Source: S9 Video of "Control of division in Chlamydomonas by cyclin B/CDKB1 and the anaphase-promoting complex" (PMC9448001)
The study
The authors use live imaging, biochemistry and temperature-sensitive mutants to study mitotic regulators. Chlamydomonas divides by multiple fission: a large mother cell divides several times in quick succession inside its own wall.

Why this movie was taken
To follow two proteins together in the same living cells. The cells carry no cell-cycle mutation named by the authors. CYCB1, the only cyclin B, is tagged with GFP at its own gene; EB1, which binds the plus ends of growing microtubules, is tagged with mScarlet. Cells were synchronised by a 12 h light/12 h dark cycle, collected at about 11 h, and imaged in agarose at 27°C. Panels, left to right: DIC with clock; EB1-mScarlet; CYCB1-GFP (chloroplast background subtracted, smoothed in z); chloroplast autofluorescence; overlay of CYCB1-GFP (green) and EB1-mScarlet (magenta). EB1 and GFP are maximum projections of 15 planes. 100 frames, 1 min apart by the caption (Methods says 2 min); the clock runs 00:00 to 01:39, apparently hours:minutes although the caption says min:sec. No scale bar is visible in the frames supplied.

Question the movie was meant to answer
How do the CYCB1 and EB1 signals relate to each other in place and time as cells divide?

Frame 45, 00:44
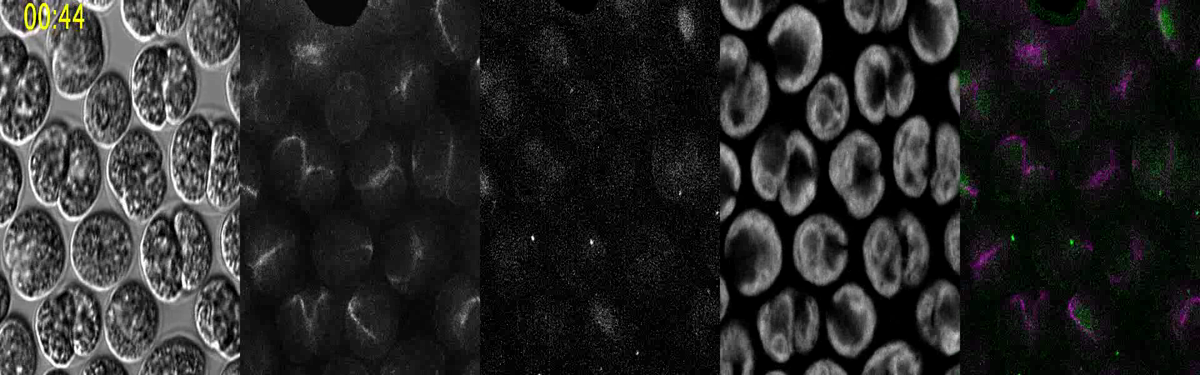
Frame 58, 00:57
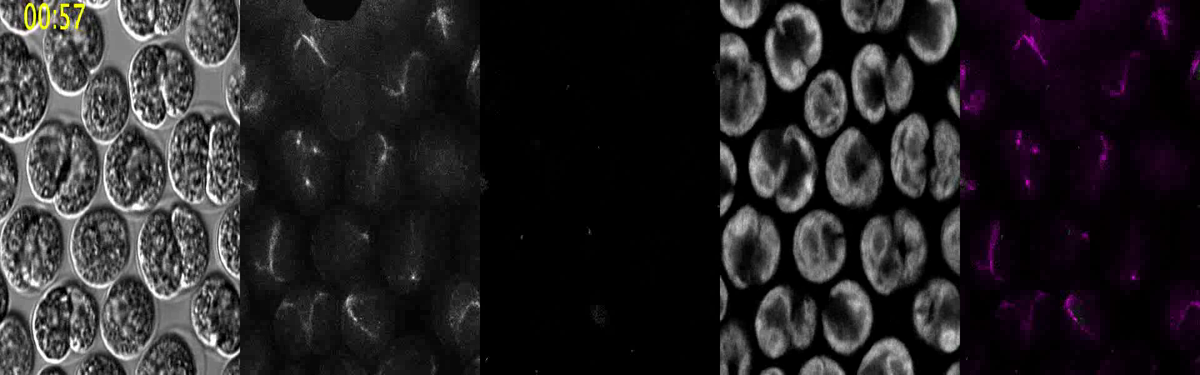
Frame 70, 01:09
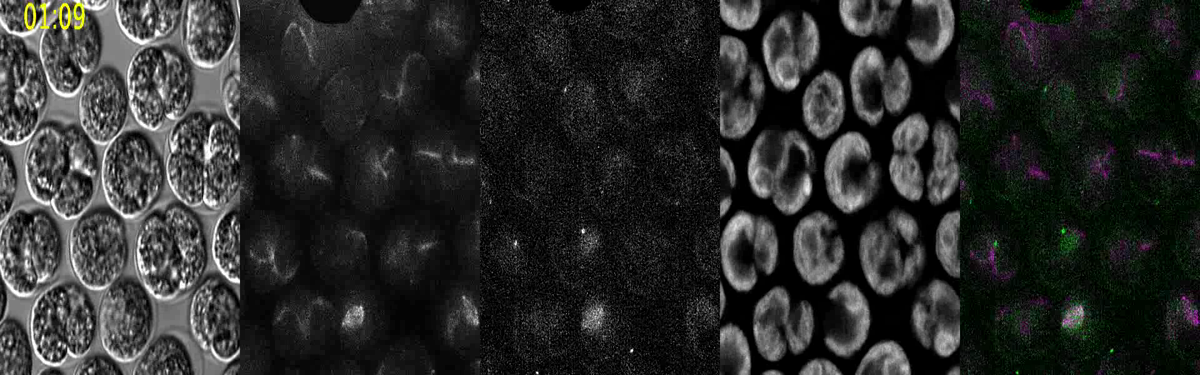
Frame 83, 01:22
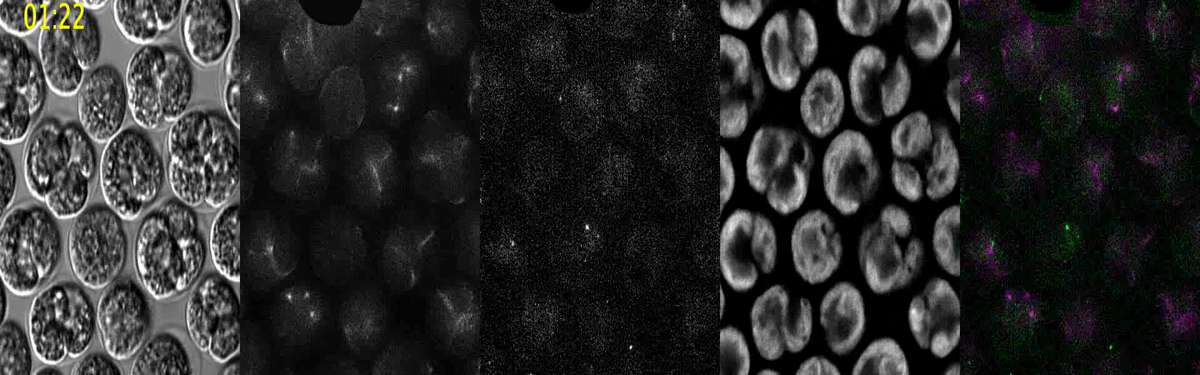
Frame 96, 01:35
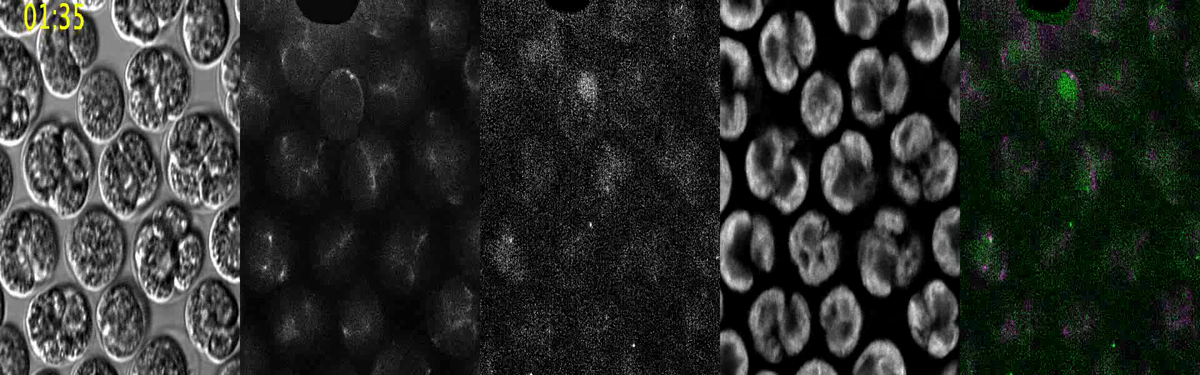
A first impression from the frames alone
Mitotic exit without prompt cleavage: a long-lived EB1 line in a mother whose chloroplast stays a single cup for most of an hour. Seen: this mother separates EB1 foci at about 00:31-00:33, has a compact spindle at about 00:35-00:36 and loses CYCB1 by about 00:38. EB1 then forms an oblique line or branched bar that is still present late in the movie. Its chloroplast becomes lopsided and lobed at 00:42-00:45 but looks rounded again by 00:50. It stays an undivided C-shaped cup through about 01:27, and a deep new notch appears only at about 01:33-01:39. The mothers that exited at about 00:24 had clefts within a few minutes. A faint CYCB1 haze seems to return from about 01:30 while the EB1 line persists. Inference: furrow ingression may have stalled or regressed, separating cyclin loss and furrow-array assembly from productive cleavage, and cyclin may return without completed division. The main alternative is a cleavage plane nearly parallel to the image plane, which one chloroplast section would miss. The notes called this mother's mitosis normal and did not follow this outcome.

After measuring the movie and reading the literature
Cell began cleaving promptly; furrow left the section
One algal cell that seemed to leave mitosis without dividing in fact opened a cleavage furrow within a few minutes, but the furrow turned inside the mother wall and dropped out of the single optical slice for a while, so a short pause or partial retreat cannot be ruled out.

The first reader saw a mother that leaves mitosis, loses cyclin B and builds an EB1 line, yet keeps what looks like an undivided chloroplast cup, and suggested that cleavage stalled or regressed. The decisive test, the z-stack, is not available. The appearance is real in this 1 cell, but cleavage did begin on time.

The spindle collapses at frames 39-40. DIC then shows a notch on the right edge and, at lower left, a wedge where the protoplast leaves the wall, with the EB1 band between them. The lower chloroplast notch, never deeper than 2.8 px before mitosis, reaches 4.8 px at frame 40 and 8.9 px at frame 46. Among 5 mothers scored it is the earliest relative to spindle collapse. The paper's own interval is 1 +/- 1 min.

The furrow then turns. The notch moves from 226 degrees at frame 40 to 278 at frame 60, and is at about 300-314 degrees from frame 70. The EB1 line moves from about 40 to 118 degrees (r = 0.96 over 34 selected frames, inflated by common trend). At frames 96-99 a cleft runs along that line. No second spindle occurs in this cell, although 5 of 6 neighbours show a later EB1 mitotic peak. The simplest reading is that the late notch is the first furrow coming back into view. One neighbour, left-middle, turns in the same way before its cleft becomes plain.

One result goes against this. The chloroplast notch falls to background at frames 63-67, and the DIC wedge, lost to an automatic score at 61-71, is lost by eye at about 65-71. For some 7 minutes neither channel shows the furrow edge. A pause or partial retreat therefore keeps about 15%.

The display favours the dull reading: chlorophyll and DIC are single mid-sections, EB1 a projection, and the authors warn about single-plane geometry. Turning in the image plane is measured; tilt and turning in z are inferred; completed cleavage is untested.

The other elements are ordinary. EB1 stays at the furrow in S3 and S4, though S7 Fig shows that its strength varies. Cyclin returns before later divisions in neighbours and in Fig 2. Only 3 of 7 wild-type cells in S7 Fig show a clear second EB1 peak, so the absence of a second mitosis here is unremarkable. I judge the reported delay mainly an optical-section artefact, in one cell.

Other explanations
1. Furrow opens promptly, then pauses or partly retreats at about 00:57-01:12 and resumes. For: notch shrinks from 8.9 px to background; DIC wedge lost at about frames 65-71; EB1 line becomes a branched patch at 61-76. Against: notch and EB1 resume further along the same angular course; a neighbour turns similarly. About 15%. Needs the z-stack.
2. Incomplete cleavage with cyclin returning in an undivided cell. Against: furrow on both sides by frame 44, line across the cell at 96-99, similar cyclin return in cleaved neighbours. Completion itself is untested. About 3%.
3. Late cleft is a second-division furrow. Against: no second pole separation or spindle here, while 5 of 6 neighbours give a detectable peak. About 2%.
4. Light damage slowing cleavage. Methods: cells imaged this way generally lost viability soon after. Cannot be tested here; would be a cause of rival 1.

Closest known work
Nearest: PMC9448001 (source; opened). Same: prompt furrow, EB1 surface, cyclin return, single-plane warning. Different: does not follow a turning furrow. PMC5717801 (opened, passages): microtubules in cleavage furrows of two-celled C. reinhardtii, fixed cells, no turning followed. PMC5103382 and PMC6560780 (openings only, not opened): the latter says daughter protoplasts rotate during successive divisions in the colonial relative Astrephomene. What is left as new: only a description of in-plane turning of the first furrow in this cell and one neighbour, and an unresolved 7-min gap.

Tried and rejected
First segmentation merged neighbours and lost the cell. Whole-outline notch search confused the cup opening with the furrow, so a restricted sector with pre-mitotic control was used. My earlier claim that the DIC wedge bridges most of the chlorophyll gap was too strong: the automatic score fails at frames 61-71 and by eye the edge is lost at about 65-71; withdrawn. Early notch depths in the left-middle and upper-left mothers include segmentation failures, so their onset times are rough. GFP amplitudes are limited by variable display scale (dark frames 3, 58). Literature search was not exhaustive.

